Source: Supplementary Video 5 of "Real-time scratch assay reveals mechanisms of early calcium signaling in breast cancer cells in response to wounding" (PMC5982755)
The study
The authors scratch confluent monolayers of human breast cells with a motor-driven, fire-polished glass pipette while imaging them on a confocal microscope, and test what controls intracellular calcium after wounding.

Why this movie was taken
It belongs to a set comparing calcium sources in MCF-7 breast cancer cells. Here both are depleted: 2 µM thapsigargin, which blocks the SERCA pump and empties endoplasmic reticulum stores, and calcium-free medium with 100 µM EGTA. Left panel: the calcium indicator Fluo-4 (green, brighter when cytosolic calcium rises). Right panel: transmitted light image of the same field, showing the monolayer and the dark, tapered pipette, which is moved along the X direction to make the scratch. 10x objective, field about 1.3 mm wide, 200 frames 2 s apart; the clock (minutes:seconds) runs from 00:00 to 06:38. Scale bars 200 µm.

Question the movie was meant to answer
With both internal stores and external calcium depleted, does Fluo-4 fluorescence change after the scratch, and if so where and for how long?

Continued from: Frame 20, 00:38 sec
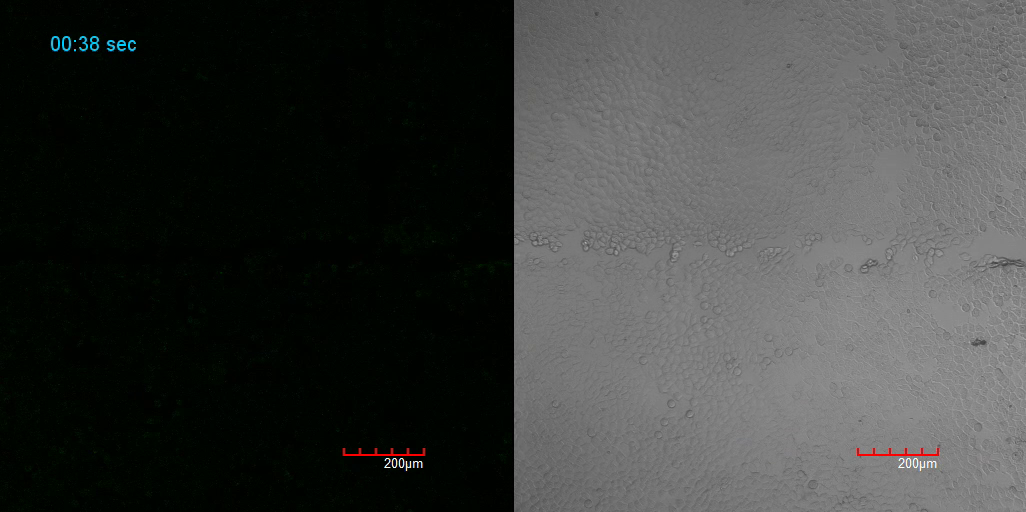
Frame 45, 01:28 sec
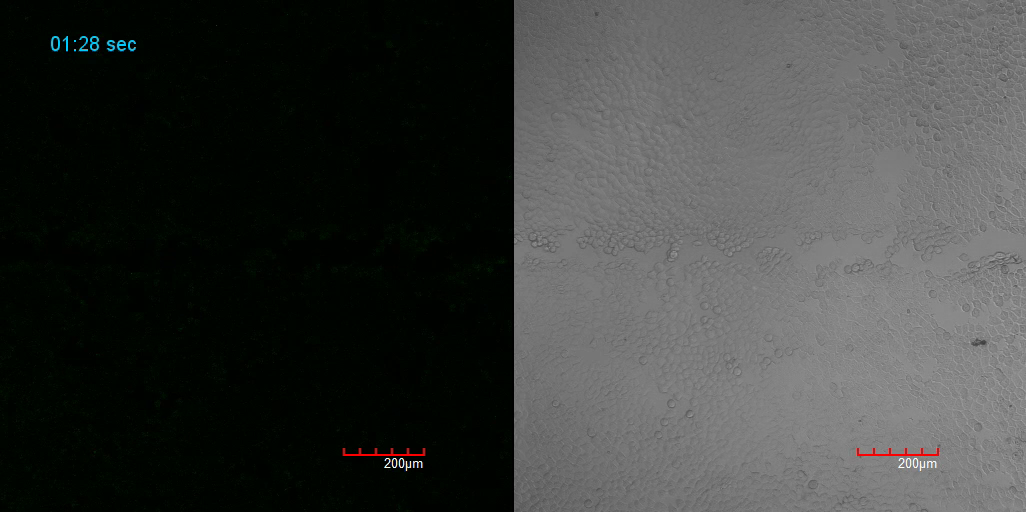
The torn MCF-7 tissue relaxes slowly, while its intact rows show no delayed calcium rise. The drawn-out strand near the field edge shortens and thickens over tens of seconds until plump, separate cell outlines appear. The freed band also spreads into a flatter cluster, the flap released at 00:24 widens into a small sheet, and a compact clump along the strand's margin opens by about 01:04 into a row of cells. This is much slower than the 2 s recoil seen earlier, so it is probably viscoelastic: cortical actin remodels while the cells stay joined, and folded pieces settle back onto the dish.

Fluo-4 in intact rows changes by only a few percent about 84 s after first contact. The faint trace in the peeled and heaped cells of the ridge and freed band creeps up, by about 20-50% above the lane's level, and then levels off by about 01:20; the strand does not follow. The rise does not spread. It coincides with these pieces settling, so more dye coming into the focal plane is the likelier cause, but a small slow calcium leak cannot be excluded so near the detection floor. The lane stays open, as expected well before migration.

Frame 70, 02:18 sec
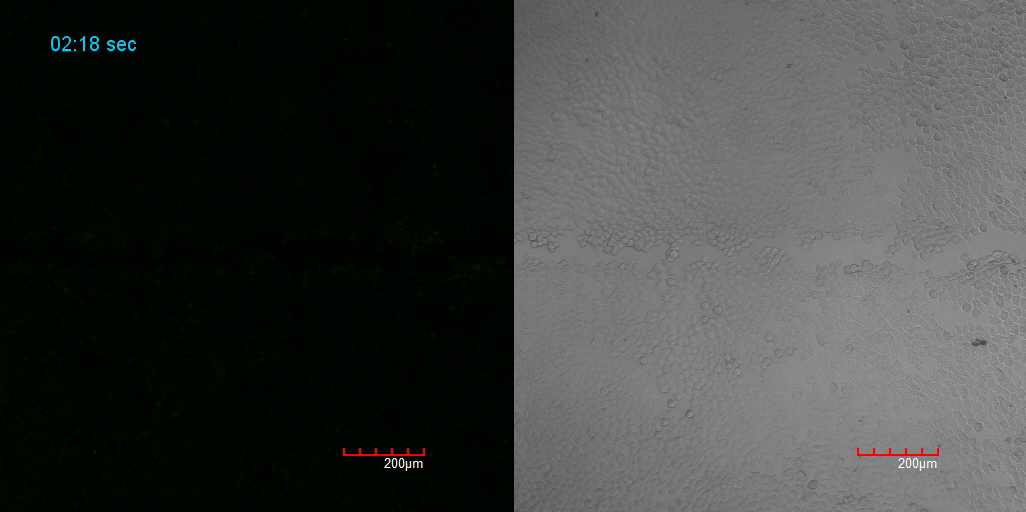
The torn MCF-7 tissue keeps relaxing, more slowly, and the sheet still shows no delayed calcium rise. The drawn-out strand near the field edge loosens further into plump cells, and at its trailing end a small knot of cells rounds up. The freed band, the ridge and the flap also go on flattening a little, while intact tissue does not change. The stored tension is therefore still dissipating over minutes, as expected for viscous remodelling of a joined cell mass.

Fluo-4 in intact rows stays at its resting level about 134 s after first contact, and the faint trace in the peeled cells is now steady when averaged over several frames. Thapsigargin-emptied stores normally activate STIM1, which opens Orai channels in the plasma membrane. If that happens here, the continued darkness suggests that EGTA leaves little calcium to enter. Torn membranes also usually need calcium influx to reseal, so ruptured edge cells may stay leaky and lose dye, making their own calcium hard to judge. Intact rows are the safer evidence, and they remain quiet.

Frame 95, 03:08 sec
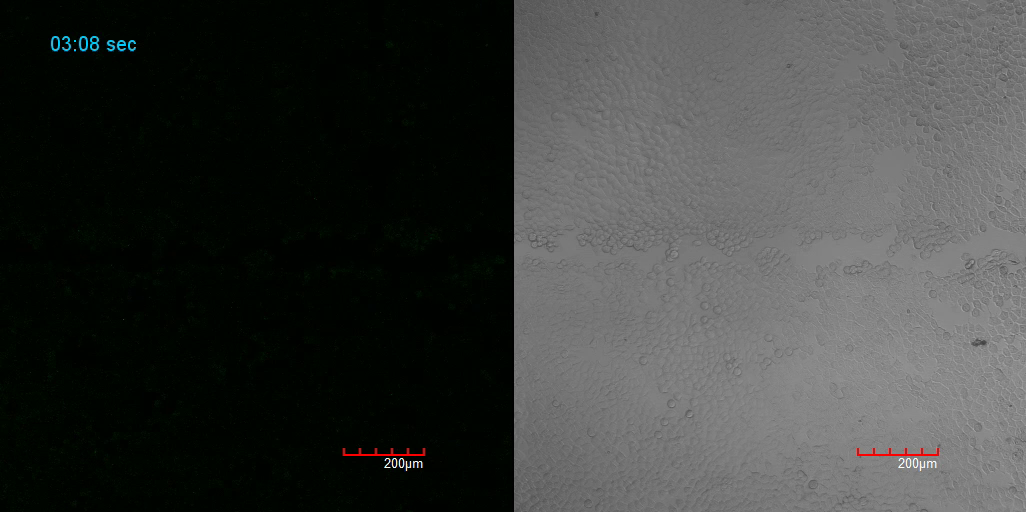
The wounded MCF-7 sheet is settling but not yet at rest, and it mounts no delayed calcium response. The strand near the field edge still opens out, and the rounded knot at its trailing end begins to stand apart from it and to turn upright, so contacts there are probably loosening or being pulled by uneven contraction. The freed band and ridge change less than before; the lane and the gaps that were there before the scratch keep their outlines.

Fluo-4 in intact rows stays at its resting level about 184 s after first contact, and the faint trace in the peeled cells holds steady without spread. This makes a slowly developing response less likely too, although small rises could be lost so close to background.

The intact cells do not visibly round up or pull apart, so calcium removal has not yet caused gross loss of adhesion. EGTA binds calcium far more strongly than magnesium, so if the medium contains magnesium, integrins can probably still hold the cells to the dish. The silence is therefore hard to blame on a collapsing sheet, and lack of available calcium remains the simpler explanation.

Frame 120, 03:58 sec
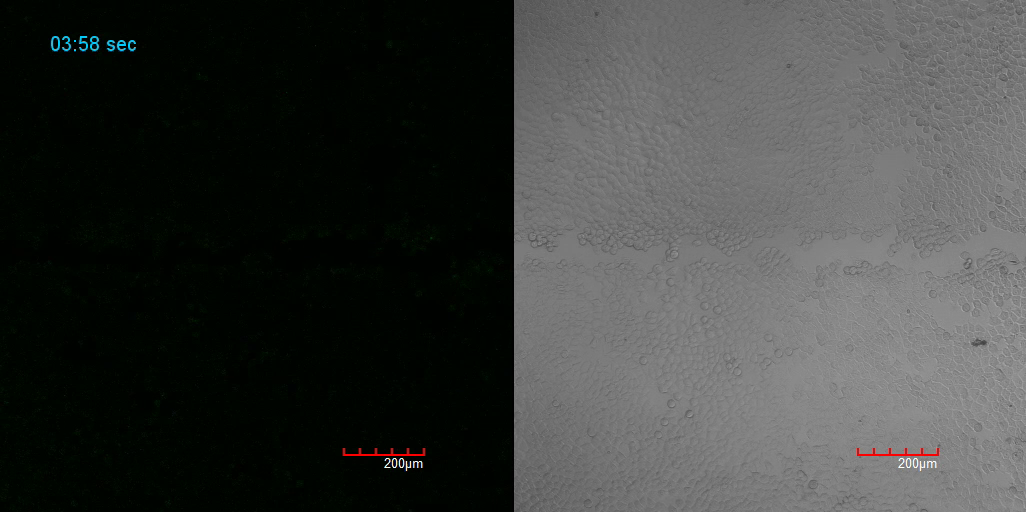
The wounded MCF-7 sheet mounts no late calcium response over these 50 s, while the last torn pieces still move slightly. The rounded knot turns upright beside the strand near the field edge, and a narrow gap opens between them, so a few loosely held cells are still rearranging. Elsewhere the clumps and margins change little, and the lane stays open with no visible spreading of edge cells into it.

Fluo-4 in intact rows remains at its resting level about 234 s after first contact, and the faint trace in the peeled cells stays steady apart from frame-to-frame noise. The lane still looks slightly darker than its borders, which suggests that the cells there retain some dye and are not simply invisible. ATP spilled by the scratch has probably been diluted by diffusion by now, so a delayed purinergic response becomes steadily less likely. The silence cannot show whether P2Y receptors were activated: IP3 could have formed and found the ER empty. Nor does this movie include a test that the dye can still respond to calcium.

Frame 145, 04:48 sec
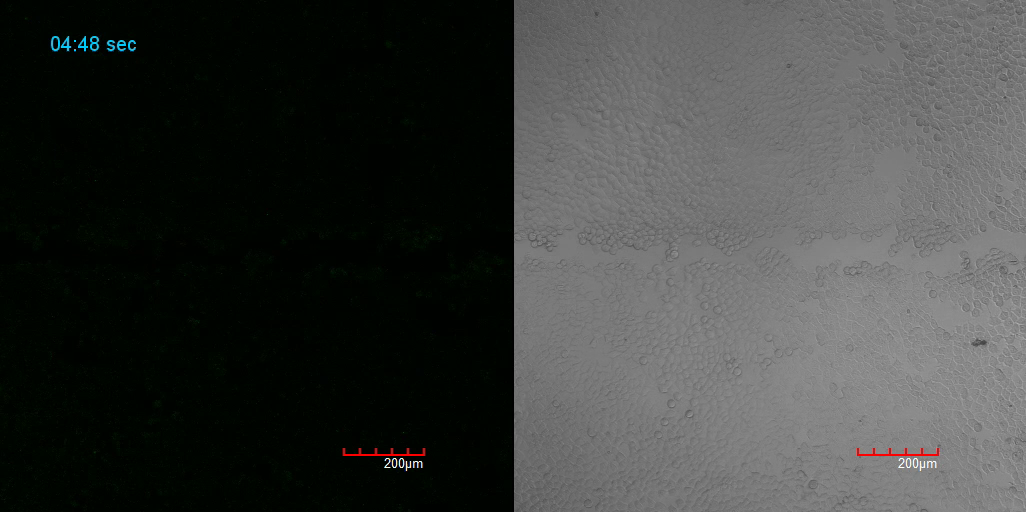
The wounded MCF-7 sheet stays close to the same state over these 50 s, with movement confined to a few torn cells. The upright knot beside the strand near the field edge loses contrast and slims, and now lies in line with a single cell next to it, so its cells are probably spreading or shifting along one another. No larger group moves or detaches, the lane stays open, and Fluo-4 in intact rows remains at its resting level about 284 s after first contact.

The margin cells keep their faint Fluo-4 trace, without a clear rise, spread or loss. Cells with open membrane tears would be expected to lose free dye within seconds to minutes, so the persistence suggests that some margin cells are intact or have resealed, although dye trapped in organelles or simple heaping of cells could look similar. If these cells are intact, their low signal is harder to blame on dye leakage and fits a lack of calcium to release or admit. The signal is too close to background to exclude a small, steady elevation.

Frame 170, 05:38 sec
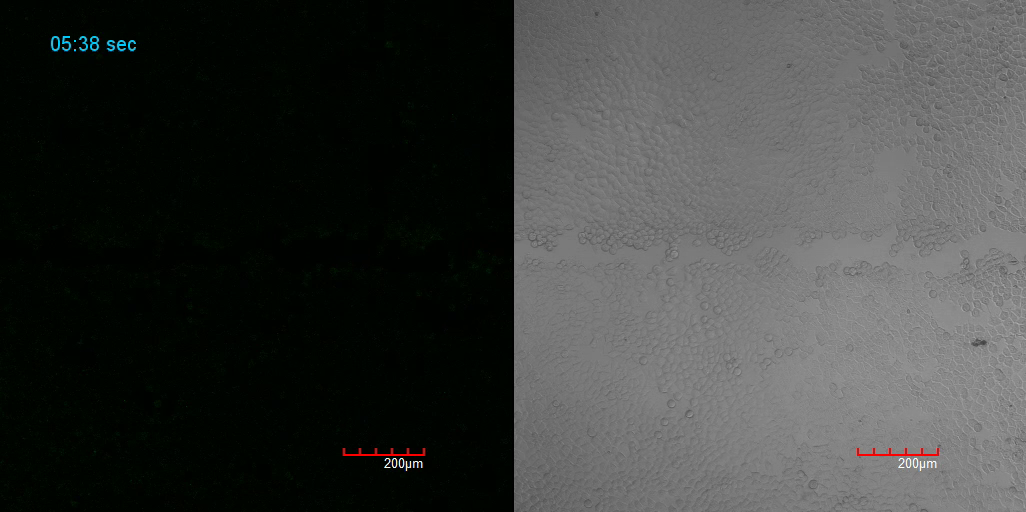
The wounded MCF-7 sheet holds nearly the same quiet state for another 50 s. The lane stays open, the larger clumps and margins keep their outlines, and Fluo-4 in intact rows remains at its resting level about 334 s after first contact. The faint trace in the peeled margin cells is unchanged, without a rise or spread.

Intact cells probably stay at low calcium because plasma membrane pumps can still expel any small leak, while EGTA prevents calcium from returning. A slow discharge from mitochondria or acidic organelles could be cleared this way without being seen, so the darkness shows no detectable net rise rather than no release at all.

Only the small knot beside the strand near the field edge still changes: it straightens into a short chain with a beaded outline. The beads could be blebs on damaged cells or simply cells seen edge-on, which a 10x view cannot separate. No other margin cells visibly swell or detach, so there is no sign of widespread delayed death. The movie is still far too short to show whether losing the calcium signal impairs later migration.

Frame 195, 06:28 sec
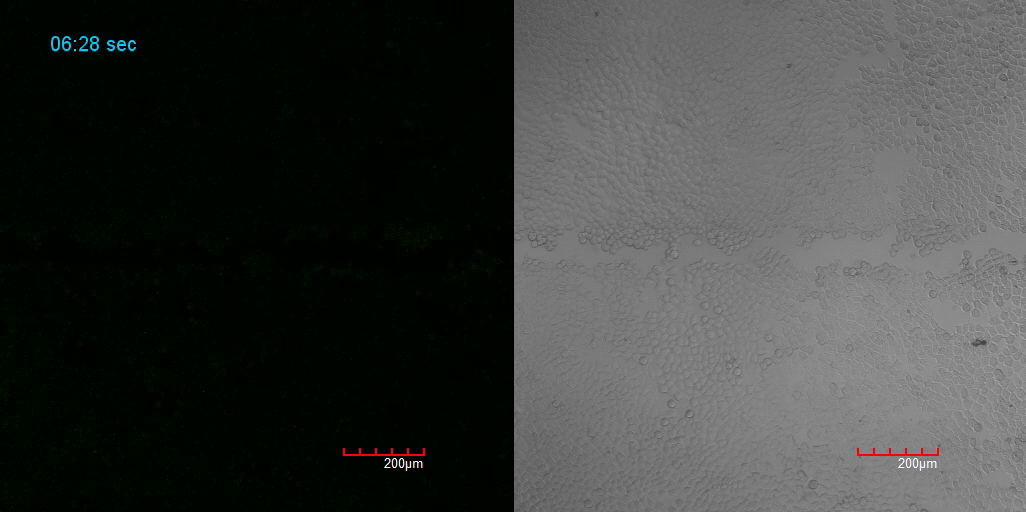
The wounded MCF-7 sheet stays quiet almost to the end of the recording. The lane remains open, the clumps and margins keep their outlines apart from slight further settling near the field edge, and Fluo-4 in intact rows remains at its resting level about 384 s after first contact. The faint trace in the peeled margin cells is still steady, at about twice the level of intact rows or somewhat less once the empty lane's level is subtracted.

For the movie's question, Fluo-4 brightens clearly only beside the moving glass, for about 2 s or less at any one place, and neither spreads to neighbours nor returns. The simplest reading is that damage or ATP signals, if produced, find no usable calcium: thapsigargin has emptied the ER, and EGTA leaves little to enter. In corneal epithelial cells, too, thapsigargin in calcium-free medium almost abolished the wave from a torn cell (PMC11023258). The brief crescent could be residual calcium in crushed cells, dye-filled material carried by the tip or an optical effect of the glass.

This movie alone cannot divide the normal response between ER release and influx; that needs the single-depletion movies. A final ionophore-plus-calcium test would show whether the dye could still respond.

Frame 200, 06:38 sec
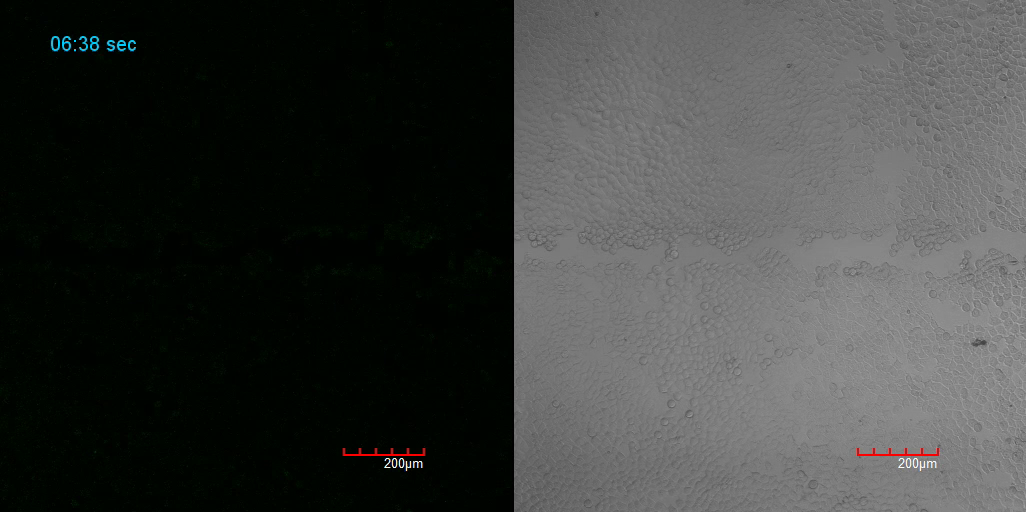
The wounded MCF-7 sheet ends the recording in the same quiet state. Over the last 10 s no cell group moves or detaches, the lane stays open, and Fluo-4 in intact rows remains near background about 394 s after first contact. The margin cells' faint trace varies from frame to frame in no consistent direction, so it is not a late response.

No single cell flashes during these seconds either. In other epithelia, cells near a wound can fire repeated calcium spikes as IP3 receptors release and SERCA refills the ER. With SERCA blocked, that cycle should be unable to run, which fits the lack of spikes here, although so short a stretch is weak evidence on its own.

The final state therefore supports depletion preventing any detectable lasting or spreading rise, but it leaves the origin of the brief signal beside the glass unresolved.

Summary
Wounded epithelia usually raise calcium through influx across torn membranes and through IP3-driven release from the ER when ATP acts on neighbouring cells. In this MCF-7 sheet, EGTA should remove the first source and thapsigargin the second. The resting cells were nearly dark in Fluo-4 at 00:00. From 00:04 to 00:30, the glass tore a lane through the sheet, and cells peeled away as linked strands and clumps. A Fluo-4 crescent about 70-90 µm across travelled under the tip, but each place it left was near background within one 2 s interval. It disappeared with the pipette by 00:32, and no wave crossed the intact rows. The torn pieces recoiled within seconds, then relaxed ever more slowly over minutes, probably as cortical tension dissipated; a few loosely held cells were still rearranging at about 05:38. Peeled margin cells kept a faint trace that crept up until about 01:20 and then stayed level to 06:38, while the intact rows did not respond. Depletion probably left the cells little calcium to release or admit.

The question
Fluo-4 does change, but clearly only beside the moving glass, for about 2 s or less at any one place (00:04-00:30; see 00:18 and 00:28). Intact rows show no spreading or delayed rise through 06:38. Peeled margin cells hold roughly twice the intact-row signal, small enough for heaping and settling to explain, though a slight calcium elevation cannot be excluded so near background. The study's companion movies supply the contrast: in calcium-free medium with EGTA alone, a wave spreads through the sheet and then fades without leaving a bright edge; with thapsigargin alone, no wave spreads but the edge cells stay clearly bright to the end. So ER release probably carries the wave and influx sustains the edge signal, and removing both removes both. In wounded corneal endothelial cells, blocking SERCA and adding EGTA together also abolishes the wave (PMC6409003). This particular dish lacks a dye-response control, and the crescent's origin stays open.

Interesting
1. The crescent fills the blunt tip's footprint, and between 00:08 and 00:28 its area grows by about 60% and its total signal slightly more than doubles. A similarly bright, growing patch rides under the tip in the EGTA-alone movie, so thapsigargin does not remove it and ER release is an unlikely main source. Dye-filled material collecting at the tip, perhaps with light redirected by glass, fits better than fresh calcium in each cell. In the untreated movie, the tip gives no signal just before contact, so glass alone is not enough there. Moderate confidence. Test by moving the tip over bare dish and over dye-free cells, and by imaging a calcium-insensitive dye.

2. Peeled cells stay joined and recoil (00:28-00:30), so some cohesion survives EGTA. Desmosomes can become calcium-independent in confluent culture and keep sheets cohesive in EGTA (PMC2905707); surviving E-cadherin contacts or entangled cytoskeleton could also bear the load. High confidence in cohesion, low in mechanism. Test with junction staining, longer EGTA exposure and desmoplakin knockdown.

3. Several peeled pieces keep Fluo-4 at or above the level of intact rows, including the freed flap (00:24) and band (00:30), and they still do at 06:38. Many of these cells are therefore probably intact or resealed, although resealing usually needs calcium; heaped cells or dye trapped in organelles could look alike. Moderate confidence that they retain dye, low confidence in their calcium level. Test with propidium iodide, a ratiometric calcium dye and a final ionophore-plus-calcium addition.

